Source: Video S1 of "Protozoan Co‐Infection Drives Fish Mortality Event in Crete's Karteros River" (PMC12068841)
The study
The authors investigate a fish kill of wild flathead grey mullet (Mugil cephalus) in August 2024 at the delta of the Karteros River, Crete, where low flow had cut the delta off from the sea and left a shallow, mostly stagnant pond. They sampled 15 freshly dead or moribund fish, examined fresh gill and skin material, cut gill sections for histology and had the water tested.

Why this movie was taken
It is part of the first examination of the fish. It shows fresh gill wet mounts from affected fish under a compound light microscope (the paper names a Nikon Eclipse 50i with a DS-Fi2 camera for its photographs). No stain or fluorescent marker is mentioned for these mounts, so colours are probably those of the material and the lighting. The first and last frames show different fields, so the view changes during the movie. Frame interval, playback speed, magnification and scale are not given; many frames are repeats.

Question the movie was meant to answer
What is present on and around the gill tissue of these fish, how abundant is it, and does anything move?

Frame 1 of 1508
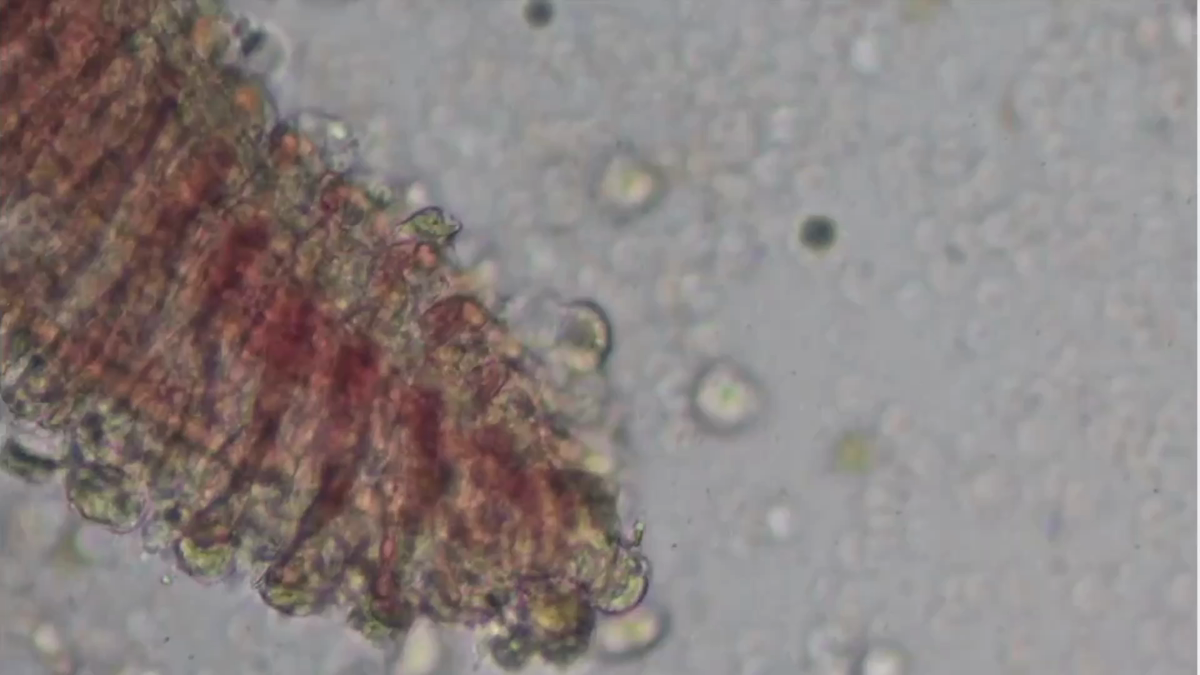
This is the tip of a gill filament from a stricken mullet, the organ that must supply nearly all its oxygen. Each filament normally carries rows of thin lamellae, in which blood flows through channels held open by pillar cells, separated from the water by a very thin epithelium. Blood runs counter to the water, which maximises oxygen uptake, and the same surface exchanges ions and ammonia. Anything that coats, thickens or erodes it lengthens the diffusion path, which is most costly in warm, stagnant, probably oxygen-poor water. The mount asks whether organisms occupy this surface, how many there are, and whether they move.

Blood still fills the tissue, as the red bands crossing the filament show; these probably follow the lamellae, though one still cannot tell whether blood is flowing. The margin is not smooth: rounded, refractile bodies, some yellow-green, crowd both edges and the tip. They could be attached protists or algae, or swollen, lifting epithelial and mucous cells; the tint hints at pigment but does not settle it. Similar-sized pale bodies and one yellowish body lie free in the fluid among many out-of-focus particles, perhaps shed cells, blood cells or microbes. Motility cannot be judged yet.

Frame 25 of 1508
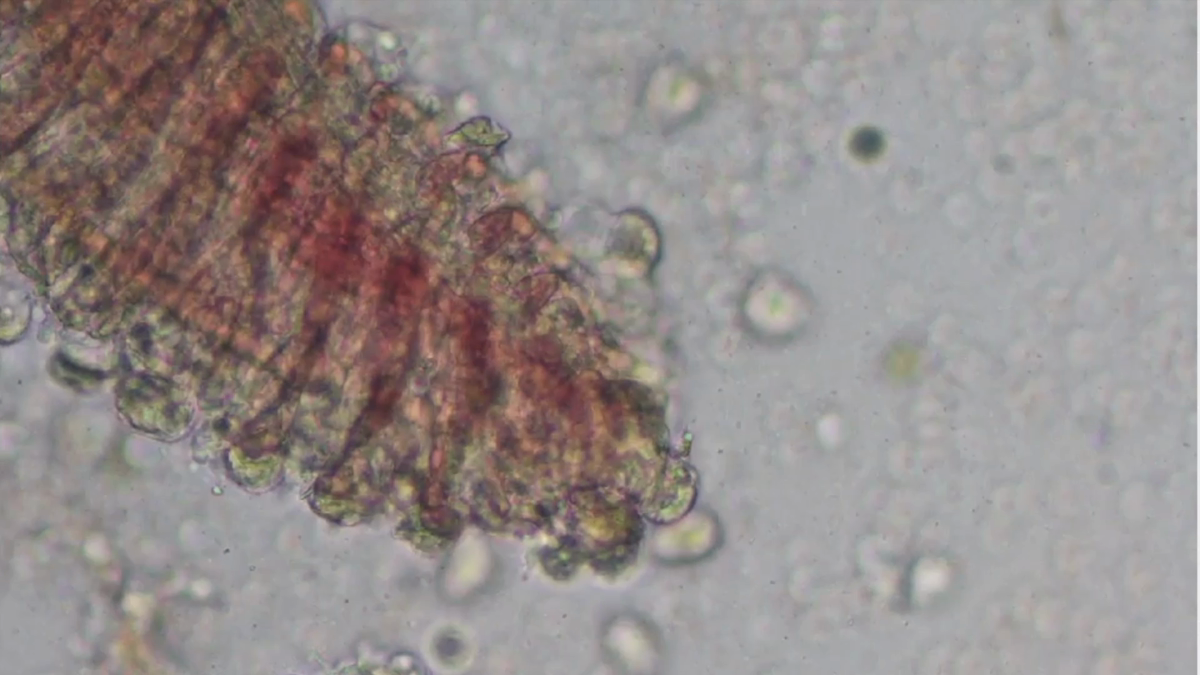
Several bodies on and beside this gill already move in place, so at least some are living organisms rather than swollen host cells. Once the specimen stops sliding under the lens, the body at the tip, one on the upper margin and two or three along the lower flank keep changing in outline or inner texture, while the tissue around them and the alga in the fluid stay fixed. None leaves its place, which fits cells that are attached, or that beat against the gill without travelling. Other marginal swellings hardly change and may be lamellar ends or swollen epithelium. The larger pale bodies in the fluid are out of focus, but some of them shimmer too.

The dark red bands keep their pattern, giving no sign of flowing blood, as expected once a gill piece is cut from its circulation. The newly exposed area below the tip holds more pale round bodies, an irregular orange-brown clump and the edge of another mass, so loose material surrounds the filament here too. Whether it came from the water or from damaged or cut gill remains open.

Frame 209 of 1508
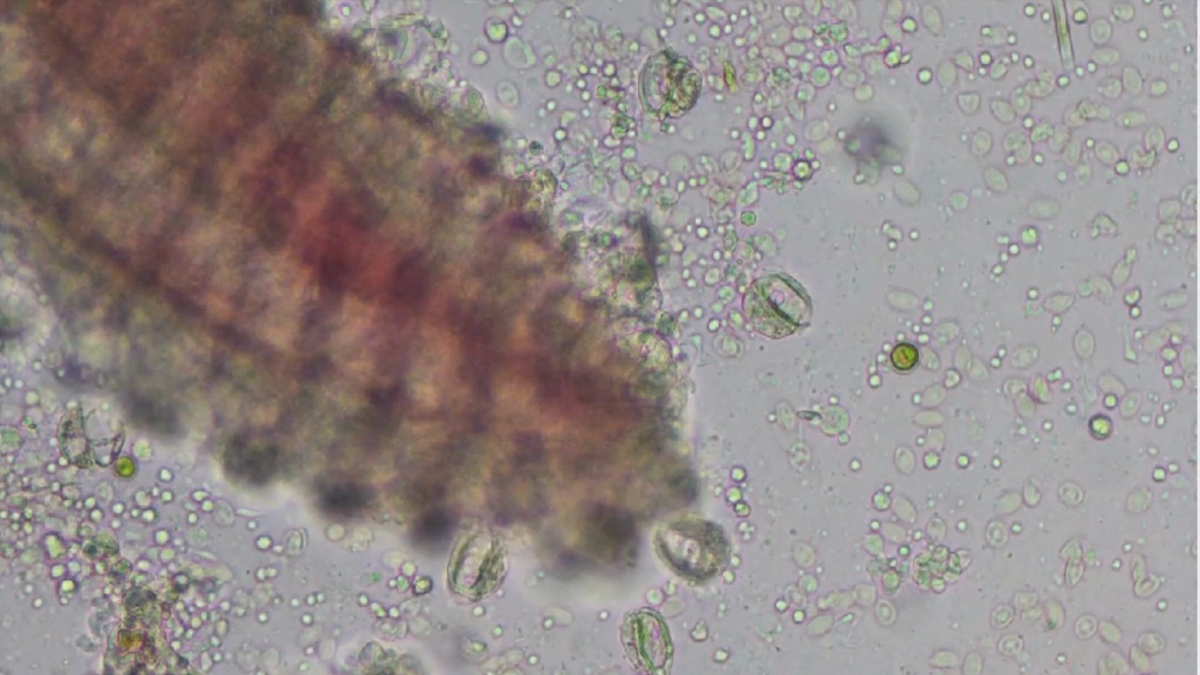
The fluid around the gill holds a mixed community of loose cells, and one kind in it is moving. Refocusing away from the filament resolves them, so their sudden abundance is not an influx. The many small pale ovals, some with a central spot, are probably the mullet's own nucleated red cells, spilled when the gill was cut or damaged. The pigmented spheres look like microalgae, and a rod resembles a diatom. Smaller refractile globules remain unidentified.

The larger pale bodies share one plan, an oval or domed cell with a lengthwise groove or ridge, about three red-cell lengths across. With focus and stage steady, at least five of them around the tip change shape continually: the one at the tip rolls from a narrow profile to a broad one, and the one beyond it repeatedly opens and closes a rim. None travels. The red cells and algae beside them stay put, so passive drift is unlikely, and a ciliate now fits better than a diatom or shed host cell. No cilia are resolved. A broken-looking body near the lower flank stays inert.

The marginal swellings on that flank, regularly spaced along the tissue banding, also stay still and now seem more likely to be lamellar ends than attached organisms.

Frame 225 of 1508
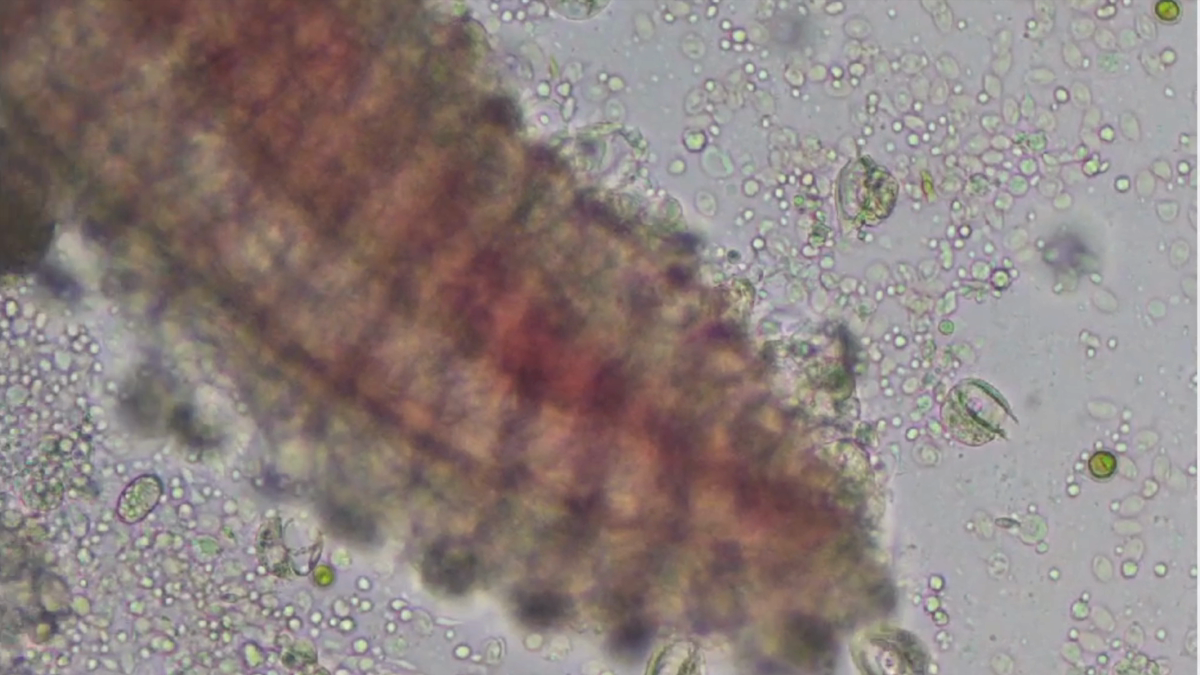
At least two of the larger grooved bodies clearly keep moving for themselves. The stage carries the whole field along, yet the one beyond the filament tip changes its outline repeatedly, from a closed oval to a dome with a flat edge whose fine ends project past the body. The one near the upper flank also goes from rounded to narrower. Neighbouring blood cells and the green alga keep their arrangement, so a local current is unlikely; these bodies are probably turning or beating in place, which makes resting diatoms less likely.

A dome on a flat, fringed base suggests a ciliate, perhaps a trichodinid seen from the side. In other fish, trichodinids hold and glide on gills with an adhesive disc, irritating the epithelium. Without a visible denticle ring or beating cilia, this remains a guess.

A granular oval cell newly in view stays still and lacks the groove, so it may be another organism or a host cell.

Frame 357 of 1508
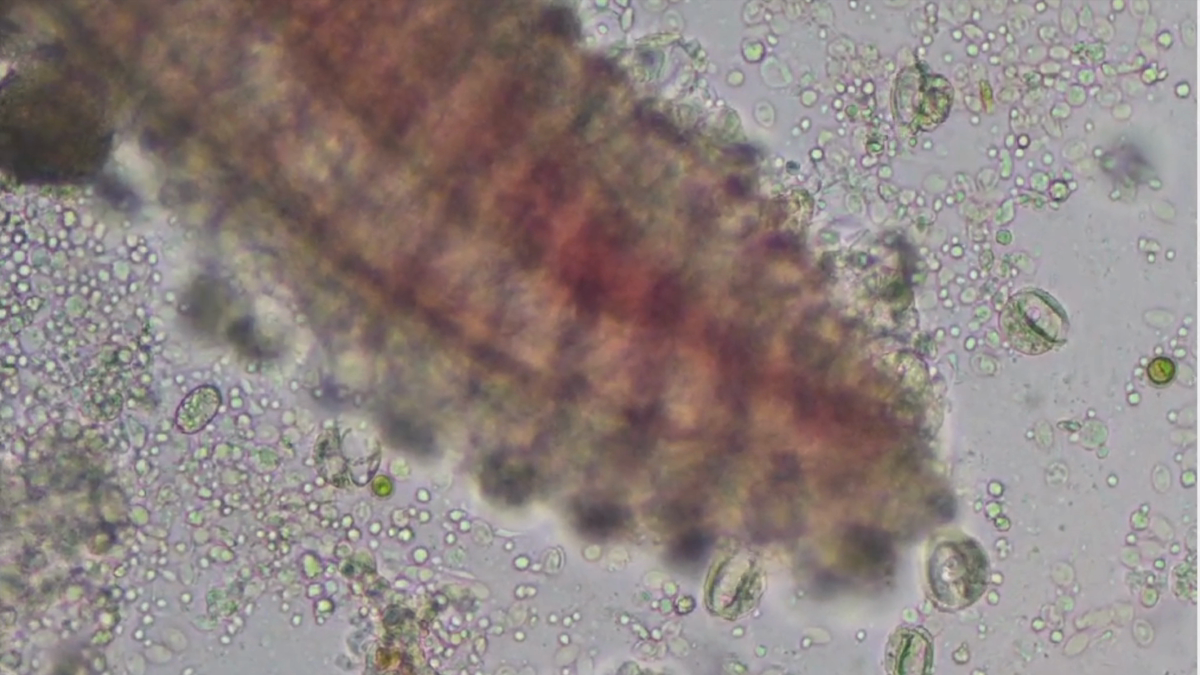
The larger grooved bodies keep beating in place without travelling, as living cells held in the mount would. The one beyond the filament tip opens and closes its rim over and over, from a dome with two projecting edges to a closed oval, while a round vacuole inside it stays where it was. That points to a flapping or beating edge rather than the whole cell spinning. A shared current would have displaced the blood cells and green alga beside it too. The broken-looking body beside the lower flank keeps its form and is probably an empty shell or dead cell.

The body at the tip shows nested rings, and others show a band. One disc-bearing cell seen face-on and at a slant could give both views, which strengthens the trichodinid guess; the "groove" would then be the disc or its rim. No denticles or cilia are resolved.

At least six such moving bodies lie around this one tip, counting one or two blurred against the lower flank, suggesting a substantial local load, although some may have detached after sampling. The granular oval cell stays still. The clump on the upper flank keeps its outline, and may be mucus with shed epithelium.

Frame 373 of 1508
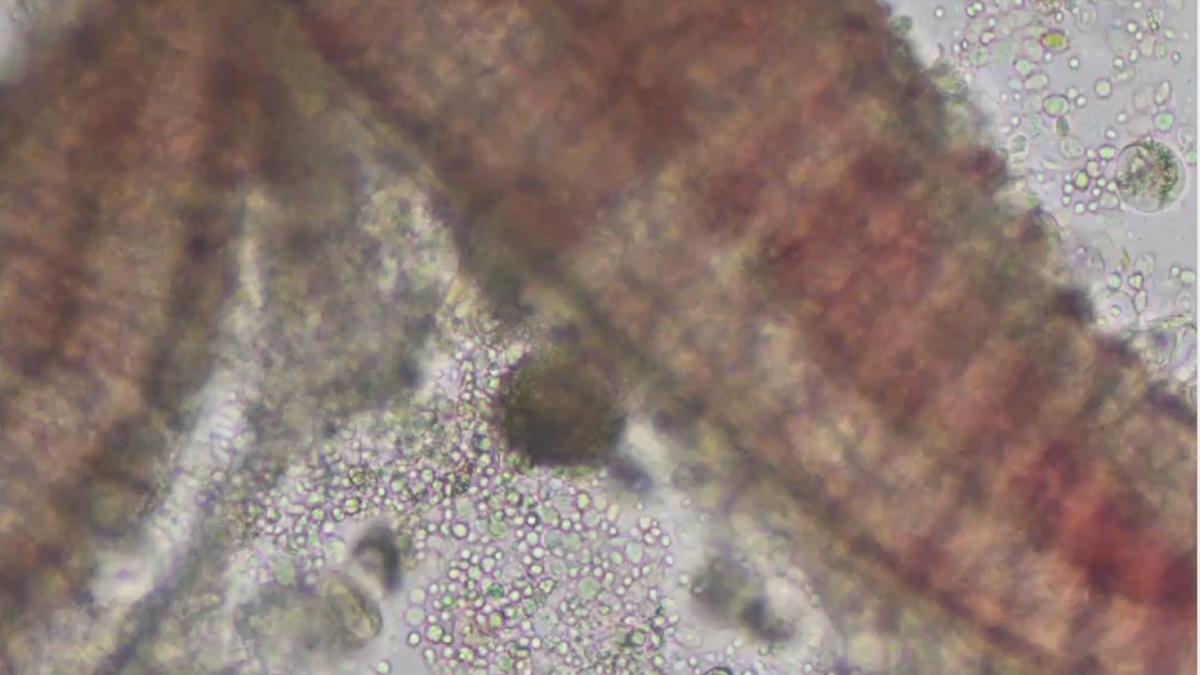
The space between two neighbouring filaments holds trapped cells and attached-looking material, a sheltered place where water would exchange poorly in life. The stage has moved toward the filament bases, and a dense crowd of small round cells now fills the cleft. They are rounder than the ovals near the tip, so they may be swollen blood cells or shed epithelial cells, gathered there or pressed out by the coverslip.

A large, opaque, brown rounded body lies against the filament and keeps its place beside it as the field shifts, which suggests that it is lodged or attached. In warm brackish water, a feeding trophont of the parasitic dinoflagellate *Amyloodinium* can look like this, but no stalk or internal structure is visible, and a clot or packed debris remains possible.

Two blurred bodies lie deeper in the cleft, one of them already changing its outline as the grooved cells at the tip do, and a round, granular cell sits beside the outer flank. None swims away from its neighbours, and no blood flow is evident.

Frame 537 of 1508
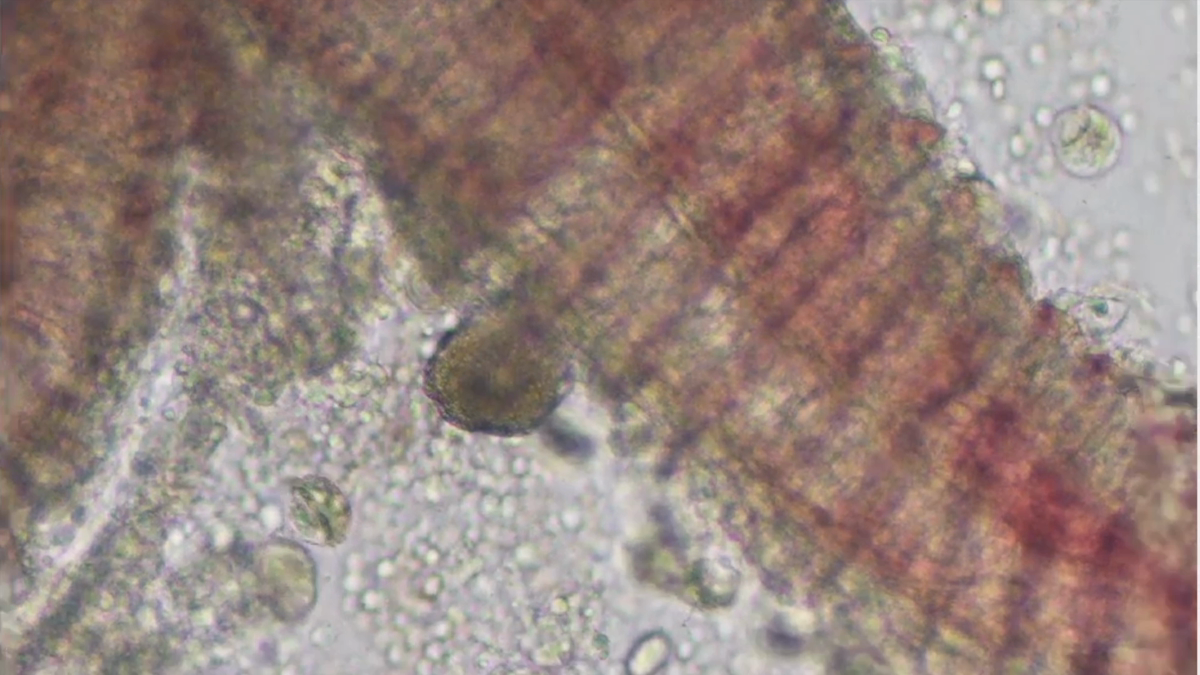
The creased oval cells on this gill are alive and moving in place, while the brown body beside them stays rigid. Whenever stage and focus are both still, the two ovals in the cleft and a pair at the lamellar edges just distal to the brown body change outline and inner texture from moment to moment, so focus does not explain it; the tissue around them hardly changes. None leaves its place. As the lamellae come into focus, another round cell with a shifting pale centre appears among the packed cells near the fork. These are probably the same organism as the grooved cells at the tip, so it occupies the filament from tip toward base. Cilia beating around a disc would explain such movement, but none are resolved.

The brown body resolves into a smooth-edged, ovoid cell with a dense, granular interior, its narrower side against the filament. A single packed cell now fits better than a clot or debris, strengthening the *Amyloodinium* trophont guess. In other fish that parasite anchors by rhizoids and damages the epithelium; here the contact is hidden and no attachment structure is visible.

Correcting the earlier note, the small round cells form a thin layer, probably settled on glass, rather than filling the cleft. Rounded cells do pack the fork itself, perhaps shed epithelium in mucus. The red lamellar bands stay fixed, without visible blood flow.

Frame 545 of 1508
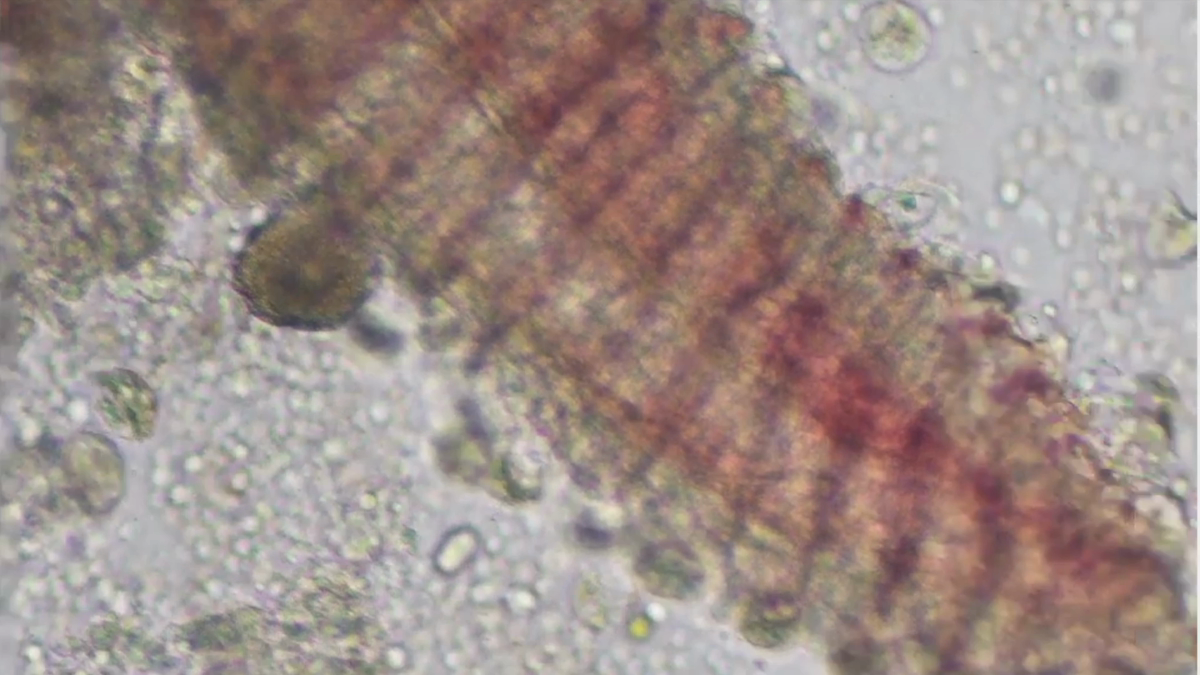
The gill and its lodged cells travel as one assembly: as the stage slides toward the filament tip, the brown ovoid, the creased ovals in the cleft and the loose round cells all shift by the same amount. None swims or glides away, so even the creased cells, which beat in place, keep their positions on the gill. The slide is too quick to show whether they beat during it. The brown cell's unchanged contact fits attachment, but loose neighbours keep their places equally well, so this cannot prove anchorage or support *Amyloodinium* further.

The distal margin now exposed carries at least two more rounded, granular bodies nestled against the lamellar edges, so the occupied surface may extend along this flank. They could be the same creased cells seen nearby, or swollen epithelium. A bright yellow-green sphere in the fluid is probably a microalga, and a granular clump beyond it may be mucus with debris.

Blood remains concentrated in a fixed dark red patch along the filament, perhaps pooled or congested, with no visible flow.

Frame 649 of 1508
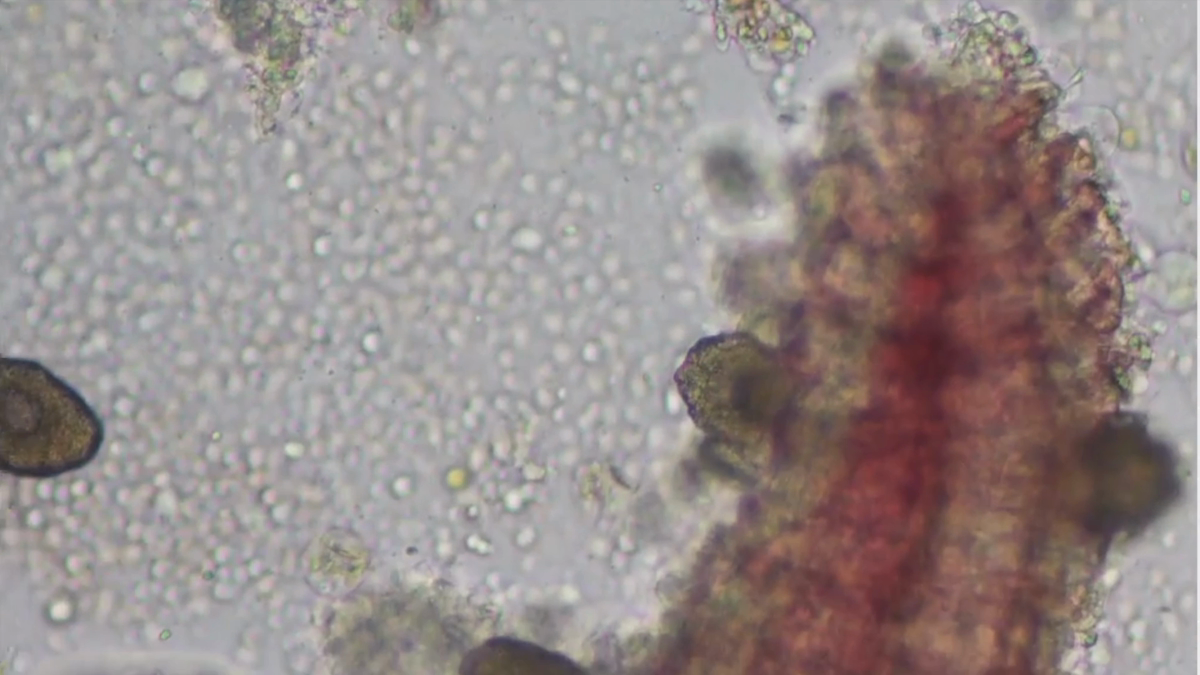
Two differently behaving cell types share these gills: grooved cells that move in place and large brown cells that do not. The stage first returns to the original tip and rests there, and about eight grooved or creased cells on and around it keep changing outline or inner texture, including a pair along the flank and one in the clump on the opposite margin. None travels. That clump therefore holds at least one living cell as well as any mucus.

The second filament then carries the same kind of large, brown granular cell as the first, so that body was not an isolated find. One is lodged against each flank, a third emerges beside the base, and a fourth lies free, surrounded by blood-sized cells. That repeated form largely rules out clots or debris. The free cell's smooth outline and pale rounded interior, possibly a nucleus or vacuole, strengthen the *Amyloodinium* trophont guess, although no stalk or rhizoids are resolved. It may have been dislodged; in other fish, detached trophonts become dividing tomonts, but no division is visible here. The brown cells show no movement of their own.

Blood fills a red streak along the second filament, perhaps an axial vessel, without visible flow.

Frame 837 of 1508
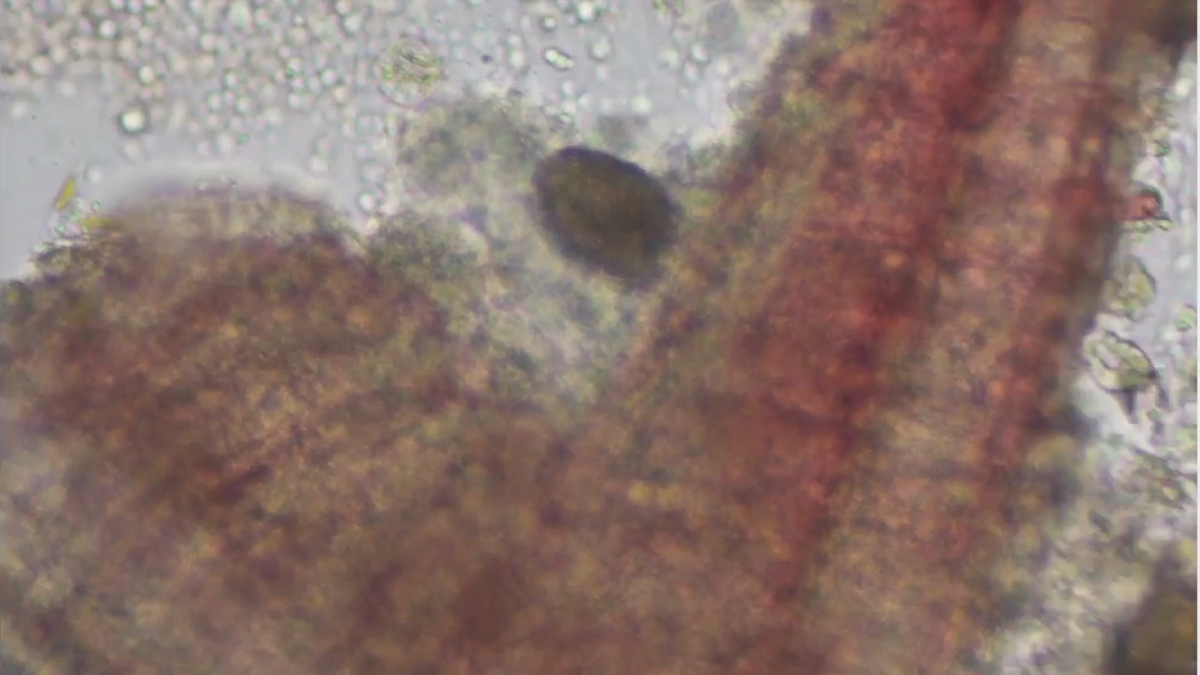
The large brown cells persist as intact, non-dividing and motionless cells, while a creased cell on the outer flank of the same filament beats or turns steadily in place. With the stage at rest the contrast is plain: the brown cells do not shift at all, and the creased cell keeps changing. The free brown cell, now seen whole, is a smooth ovoid about six red-cell lengths long, with a dense granular interior, a central paler sphere that is probably the nucleus, and a small clear zone at one pole. That fits a well-fed *Amyloodinium* trophont packed with food and reserves; in another mullet species trophonts are opaque, round to pear-shaped and 37–115 µm long [PMC9515224], a range this cell would fall in if its neighbours are red cells of about 10 µm. The clear pole might be where it once held on. No stalk or rhizoids are resolved, so the identity remains a guess.

The third cell proves to lie in the cleft between two filaments, in pale granular material that is probably mucus and shed epithelium. In other fish, irritated gills overproduce both, which would hinder water exchange here. Part of a further brown body appears beside the outer flank, too incomplete to count as the same kind.

A pigmented spindle beside the neighbouring filament is probably a diatom. The blood streak shows no flow.

